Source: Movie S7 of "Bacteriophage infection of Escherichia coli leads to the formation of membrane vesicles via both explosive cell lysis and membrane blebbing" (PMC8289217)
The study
The authors add the lytic phages T4 or T7, or phage buffer as a control, to E. coli K-12 MG1655 and follow the bacteria by live microscopy, asking whether phage infection is connected to the formation of membrane vesicles and, if so, by what route.

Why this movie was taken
It is part of the live super-resolution imaging of cell membranes in phage-treated cultures. It shows E. coli MG1655 treated with T4 phage (matched to T4 by file number and figure order; the companion movie is T7). Phage was added to early log phase cells at a multiplicity of infection of 0.1, and cells were placed on LB solidified with gellan gum. Green is the lipophilic dye FM1-43FX, which stains membranes. Imaging is 3D structured illumination (3D-SIM). Single panel, 31 frames; no clock is printed and the frame interval is not stated. The scale bar is probably 2 µm, as in the matching figure.

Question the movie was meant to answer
What happens over time to the membrane of an E. coli cell in a T4-treated culture, and where on the cell do any changes occur?

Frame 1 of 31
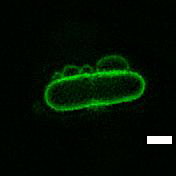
This is a single Escherichia coli rod whose envelope is labelled with FM1-43FX, a lipophilic dye that reports where membrane is. That envelope has an inner membrane, a thin peptidoglycan wall that holds the rod shape against turgor, and an outer membrane tethered to the wall by lipoproteins. From other work, T4 binds LPS and OmpC, pierces the envelope with its tail and injects DNA; later, holin and endolysin open the inner membrane and digest the wall, releasing progeny. The experiment asks whether infection also yields vesicles, either by blebbing from intact cells or by membrane fragments resealing after explosive lysis.

The cell is still a rod, with a continuous membrane outline and rounded poles, so its wall is probably still load-bearing. Yet its envelope is already disturbed: a row of about four blebs lines one flank, from a small one near one pole to a broad dome over the other half, while the opposite flank is nearly smooth. The bleb membranes are fainter than the cell outline, as expected if only outer membrane has lifted off, though the dye cannot prove this. At a multiplicity of 0.1, few cells are infected initially, so infection of this cell is likely but unproven.

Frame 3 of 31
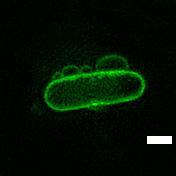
The envelope is holding steady. The rod keeps its length, width and rounded poles, and all four blebs stay attached at the same places along one flank, so the cell has neither lysed nor shed a vesicle. Blebs that keep their positions suggest patches of membrane pinned at their edges, perhaps where lipoproteins and other outer-membrane links to the wall remain intact; material simply resting on the cell would be freer to drift.

Bleb outlines shift only slightly: the second and third look a little rounder and more separate, and the broad dome's margin curves in a bit at its base. That fits a soft, unsupported membrane relaxing, but it is too small to call pinching off. Faint membrane signal also lies outside the opposite flank near mid-cell, possibly a small bleb mostly out of focus. The grainier cytoplasm is probably reconstruction noise, so it is not evidence of dye entering through a leaky inner membrane.

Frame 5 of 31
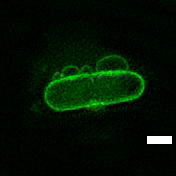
The envelope remains in the same blebbed but intact state. The rod keeps its shape and unbroken outline, so the wall is still carrying the load, and all four blebs stay seated on the same flank without growing, merging or detaching. The third bleb's margin fades and then returns, so its apparent rounding is not growth or pinching. Bulging membrane can evidently stay attached to an unlysed cell, but this neither shows that vesicles will be released nor rules out later lysis.

Membrane signal at mid-cell on the opposite flank persists and now looks a little broader, which supports a small bleb or fold lying partly out of focus. A short spur of membrane is sharper just inside the blebbed flank, and weaker signal has marked this spot since the first frame. It lies almost exactly at the rod's midpoint, where E. coli builds its division septum, so an early septum is a fair candidate. The outline shows no clear constriction, however, and a local fold of inner membrane would look the same.

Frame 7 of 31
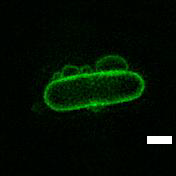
The envelope again holds without lysis or release: the rod keeps its shape and continuous outline, and all four blebs remain seated on the same flank. The second bleb's cap looks flatter and steeper-sided, but this is no larger than earlier flicker, so it shows at most that the raised membrane is pliable.

The spur inside the blebbed flank no longer reaches into the cell as a strand, but weak membrane signal remains at its midpoint site, opposite a slight inward thickening of the other flank. A paired disturbance at the rod's middle keeps an early septum possible, although the outline shows no deepening constriction. The signal outside the opposite flank has stayed at the same mid-cell site and now looks more like a small, discrete protrusion, which strengthens the case for a fifth bleb. Membrane lifting is then probably not confined to one side. The cell interior looks darker, but so does the haze outside it, which points to focus or reconstruction, not loss of cytoplasm.

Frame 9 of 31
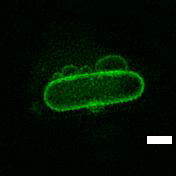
The cell keeps its rod shape, unbroken envelope outline and four blebs on one flank, so the wall still holds turgor and no membrane has visibly been released. The second bleb's cap is rounded again, which makes its earlier flattening a passing fluctuation. The third bleb's rim is broken into faint pieces, but its base has not moved and it has faded and recovered before, so this is not evidence of rupture.

The clearest gain is on the opposite flank, where the mid-cell protrusion now shows a thin, curved rim around a darker centre, perhaps with a second small arc beside it. That hollow form strongly supports a fifth bleb: membrane lifted around a fluid-filled space, not a solid fold. Its rim stands about 0.28 of a scale bar from the envelope and has edged outward since frame 7, while the dome and the rod have not moved. That favours slow local growth over a change of focus, though the shift is still small. The cell interior brightens together with haze outside the cell, so dye entry through a damaged inner membrane cannot be inferred.

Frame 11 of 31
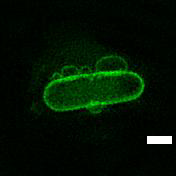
The mid-cell bleb on the opposite flank is growing while the rest of the cell holds still. Its outer rim has become a more continuous curved line and stands about 0.33 of a scale bar from the envelope, up from 0.28 two frames ago. The rod's outline and the dome's height do not change, so the stage has not simply changed focus; membrane is probably lifting further at this one site, although a bleb swelling from just above or below the image plane would look much the same. The second small arc beside it has not persisted, so it was probably noise. The wall still holds and no bleb has visibly left the cell.

The membrane spur inside the blebbed flank remains at its mid-cell site, roughly facing the thickened, inward-bulging envelope beside the fifth bleb. Paired membrane signal at the rod's midpoint makes an early septum plausible. The outline dips slightly there at most, so division is unproven, and local inner-membrane folds remain an alternative.

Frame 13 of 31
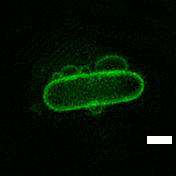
The fifth bleb, at mid-cell on the otherwise smooth flank, keeps growing and is now clearly a hollow bulge of lifted membrane. Its rim has gone from a shallow cap to a deep U with both sides running back to the cell, enclosing a dark space. It stands about 0.37 of a scale bar from the envelope and is about 0.4 wide, having advanced at the same steady pace as over the frames before. The envelope beneath runs on unbroken, which favours outer membrane lifting over an intact wall and inner membrane. If the wall had been breached there, turgor would probably push inner membrane and cytoplasm out through the gap.

The four older blebs keep their bases and heights, so this growth is local, and the rod neither lyses nor visibly releases a vesicle. The mid-cell spur is weaker and more scattered, but its signal stays at the rod's midpoint opposite the inward bulge beside the fifth bleb. An early septum therefore remains possible, as does local membrane folding, because no constriction deepens.

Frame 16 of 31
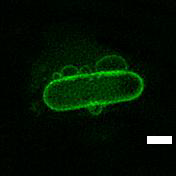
The mid-cell bleb is still enlarging, but more slowly: it keeps its hollow form, and its rim has crept out to about 0.39 of a scale bar while its width barely changes. The broad dome keeps its wide base and height. Resistance from links at the bleb's edges, or a dwindling supply of slack membrane, could slow the lifting; the movie cannot say which.

The smallest bleb, near the pole, now shows its shape better: its rim closes into an almost complete ring that touches the cell over a narrow base. That form suits a rounded bleb on a short neck, or a vesicle already sealed but still stuck to the surface. An optical section cannot tell these apart, and the ring sharpens only in this frame while its neighbours also become crisper, so I would not call it pinching off.

The rod is unchanged, so the wall still holds. Specks of membrane signal stay just inside the blebbed flank at the rod's midpoint, facing the persistent inward bulge, as an early septum would; still, no constriction deepens and local folds could look similar.

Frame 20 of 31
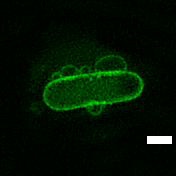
The mid-cell bleb continues to enlarge slowly while the other blebs and the rod keep their shape. Its hollow U has widened slightly and now reaches about 0.41 of a scale bar from the envelope, with a somewhat crisper rim; the dome's height has not changed, so the gain is not a general change of focus. The near-pole bleb no longer closes into a ring. Its rim is again an arch that meets the cell at its base, so the ring was passing and gives no sign of a sealed vesicle; a bleb still joined to the outer membrane is the simpler reading.

Beneath the mid-cell bleb the envelope remains continuous and bows slightly into the cell. Small membrane specks stay just inside the opposite flank at the same midpoint throughout, which makes noise an unlikely explanation. A pair of inward marks at the exact middle of the rod fits an early or arrested septum better than folds at random places, yet no constriction deepens. Slightly brighter cytoplasm is within earlier fluctuation and does not show dye entry.

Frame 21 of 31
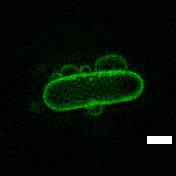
The envelope does not visibly change state over this single step: all five blebs keep their bases, the rod keeps its shape, and nothing lyses or detaches. The third bleb's rim is now a complete, flat-topped arch with both sides reaching the cell. Because its base has not widened, the earlier breaks in this rim were probably lapses in signal, not holes in the membrane.

At the mid-cell bleb, membrane signal partly fills one side of the base, next to the inward-bulging envelope, while the far side stays a thin rim around a dark space. Membrane may be folded or overlapping at that edge, but a slight focus change would look the same, so this is not yet evidence of collapse. The speck facing it persists without constriction, leaving septum or fold unresolved. The cytoplasm has darkened together with the outside haze, which supports reading its earlier brightening as background, not dye entry.

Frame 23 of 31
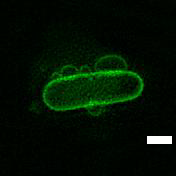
The mid-cell bleb creeps outward again, to about 0.42 of a scale bar, and has widened to nearly half a bar, while the broad dome and the rod's outline stay as they were. The membrane that partly filled its base has cleared to show a hollow ring-like rim, which is fainter and more broken; that goes against lasting folding or collapse, and broken rims here and at the near-pole bleb are within earlier flicker. All five blebs stay attached and the wall is probably still bearing turgor.

The third bleb is beginning to stand apart from the second, as the wall they seemed to share near the cell surface fades. This may be the third bleb rounding up, but its base has not closed.

At mid-cell, the inner speck on one flank faces a small inward point of membrane beside the fifth bleb, and the envelope above the speck looks thinner. This keeps an early septum likely, but no constriction deepens. The cytoplasm and outside haze brighten together, so dye entry remains unsupported. A faint membrane patch just beyond one pole, present since the first frame, does not move; it could be a vesicle, debris or an out-of-focus bleb, and its release was not seen.

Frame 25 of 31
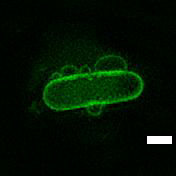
The mid-cell bleb is still growing slowly, and no membrane leaves the cell. It regains a nearly unbroken U-shaped rim around a dark space, with both sides meeting the cell, and it now stands about 0.43 of a scale bar out and half a bar wide. The near-pole bleb again shows a rounded arch. Their recovery means the recent breaks were lapses in signal, not tearing. The broad dome keeps its span and height, so lifting has stopped, or become too slow to see, everywhere but at mid-cell.

Inside the blebbed flank, the mid-cell speck is now a compact point of membrane beneath a thinner stretch of envelope, at the same midpoint as before. The sharp inward point opposite has softened into a smooth, bright band, but membrane is still thickened inward there. A pair held at the middle of the rod fits an early or stalled septum, although the rod does not constrict further and inner-membrane folds are not excluded. In other work, outer membrane that loses its wall anchorage at the division site blebs at mid-cell, as in tol-pal mutants (PMC7391070), so the growing bleb may lie on a weak division site here too. Cytoplasm brightness is within earlier fluctuation, so dye entry remains unsupported.

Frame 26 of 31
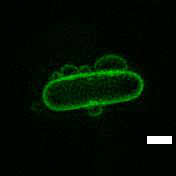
The envelope stays blebbed and unlysed over this single step, with all five blebs attached, the broad dome at the same height and the rod's outline closed, so the wall is probably still bearing turgor. The second bleb's rim is a smoother arch, while the third looks lower and flatter and the near-pole bleb's arch is broken again. Each has flickered this way before, so none of this shows collapse or release. The mid-cell bleb keeps its hollow centre; one step is too short to show its slow outward creep.

At mid-cell, the inward point of membrane beside the fifth bleb is distinct again, and the compact speck facing it has faded to a diffuse patch at the same place. The two sites vary in sharpness but not in position, which suits a real paired structure such as an early or stalled septum better than chance folds, though no constriction deepens. Cytoplasm and outside haze darken together, which again argues against dye entry.

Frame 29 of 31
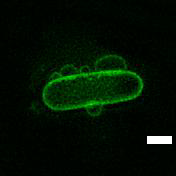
The third bleb is rounding up and separating from its neighbour. Its low, flat rim recovers to an arch that looks like a small, nearly closed ring touching the cell, and a narrow gap now divides it from the second bleb, where the two had seemed to share a wall; its base has narrowed by roughly 0.1 of a scale bar. That could be a bleb on a narrowing neck, but the ring form flickers, as the near-pole bleb's did, so it is not evidence of a sealed vesicle. The near-pole bleb's broken rim has meanwhile become a broader, peaked arch, showing again that its earlier gaps were not ruptures. The mid-cell bleb has edged out to about 0.45 of a scale bar, while the dome keeps its reach. No bleb leaves the cell, and the rod's outline stays closed.

Inside the blebbed flank, the compact speck has sharpened again, joined by a short oblique strand nearer the dome. The strand is fainter and a little off the midpoint and may be a separate fold. The speck still pairs with the inward bulge across the rod's middle, so an early or stalled septum remains a good candidate even without deepening constriction. The cytoplasm is brighter, but haze outside also rises, so dye entry remains unproven.

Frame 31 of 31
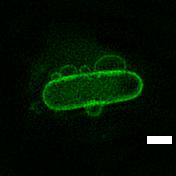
The cell ends the movie as it began, a blebbed but unlysed rod, with five blebs seated on its envelope and none seen to leave. The third bleb's near-closed ring lasted only briefly: it flattens, then becomes a peaked, broken arch. The near-pole bleb now forms a small ring instead. Because these forms come and go while the blebs stay in place, soft membrane still joined to the cell explains them better than sealed vesicles.

Inside the blebbed flank, the speck persists at the rod's midpoint, opposite the thickened envelope beside the fifth bleb, with a remnant of the strand nearby. An early or stalled septum fits this lasting pair, though no constriction has deepened. Cytoplasm and outside haze brighten together, leaving dye entry unproven.

Over the movie, the main net change is growth of the mid-cell bleb, from a faint foot of membrane to a hollow bulge about 0.45 of a scale bar high and half a bar wide, quick at first and then slow. The dome and the rod held still meanwhile, so a general change of focus does not explain it. The third bleb also narrowed and separated from its neighbour. In this cell, membrane bulges along the flanks without explosive lysis. That fits a blebbing route to vesicles, but neither release nor infection of this cell is shown, and linking the blebs to T4 needs the buffer control.

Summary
The *E. coli* envelope has a turgor-bearing wall between two membranes, with the outer one tethered to the wall. FM1-43FX shows membrane bulging from this envelope while the rod beneath keeps its length, width and unbroken outline. No clock or interval is given, so times are frame numbers.

At frame 1, four blebs already sit along one flank, so their formation was missed. They stay in place to frame 31, and the largest keeps its height. Their rims break and recover, and near-closed rings come and go (near-pole bleb at frames 16 and 31, third bleb near frame 29), which does not show pinching off. After about frame 20 the third bleb narrows slightly and separates from the second. On the opposite flank, a fifth bleb grows at mid-cell: faint signal becomes a curved rim by frame 9 and a hollow U by frame 13. Its height rises from about 0.26 of a scale bar at frame 7 to 0.37 at frame 13, then creeps to about 0.45 by frame 31.

The bleb rims are fainter than the cell outline, which fits outer membrane alone lifting off, with remaining tethers probably holding the edges. No lysis or vesicle release is seen.

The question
The movie answers this partly. The membrane of this cell bulges outward as blebs seated on the side walls, four on one flank and one at mid-cell on the other, with none on the pole caps. Frames 1 and 31 show how stable the original four are; frames 7, 13, 16 and 31 show the fifth enlarging, fast and then slowly. The rod and the dome do not change meanwhile, so a general focus shift does not explain it, though swelling from just outside the image plane might contribute.

The rod never lyses, so these bulges did not come from explosive lysis of this cell. By contrast, a cell in companion movie S5 bursts and its outline opens within one frame. The bulges fit a blebbing route to vesicles, but release is not seen. At a multiplicity of 0.1, infection is unproven, and T4 causation needs the buffer control.

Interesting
1. A membrane speck inside one flank faces an inward bulge beside the fifth bleb, and the pair stays within about 3–5% of a cell length of the rod's midpoint throughout. An early or stalled septum is the likelier reading, with moderate confidence, because no constriction deepens. The growing bleb then sits at a division site; in tol-pal mutants, outer membrane poorly anchored there blebs at mid-cell (PMC7391070). Companion movie S8 also shows membrane rings beside a septum. FtsZ, Pal and inner-membrane markers would test this.

2. The blebs are large: the dome spans about 1.2 scale bars, whereas typical outer-membrane vesicles are 20–250 nm (PMC7918800). They may be broad patches of lost tethering; losing Lpp raises vesicle output about a hundredfold (PMC12448975). I am confident of the large size and only moderately of the cause. Separate membrane labels and Lpp or Pal mutants would test it. The rod is 3.9 bars long and 1.2 wide, and measured rods in companion movies S5 and S8 are about 1.0–1.6 bars wide. A 2 µm bar would make them all unusually wide, so the bar is probably nearer 1 µm. Checking the calibration would decide.

3. The rod does not lengthen measurably. Infection, stress, light damage or a short recording could explain this. Confidence in the cause is low; timed imaging with labelled T4 and buffer controls would help.

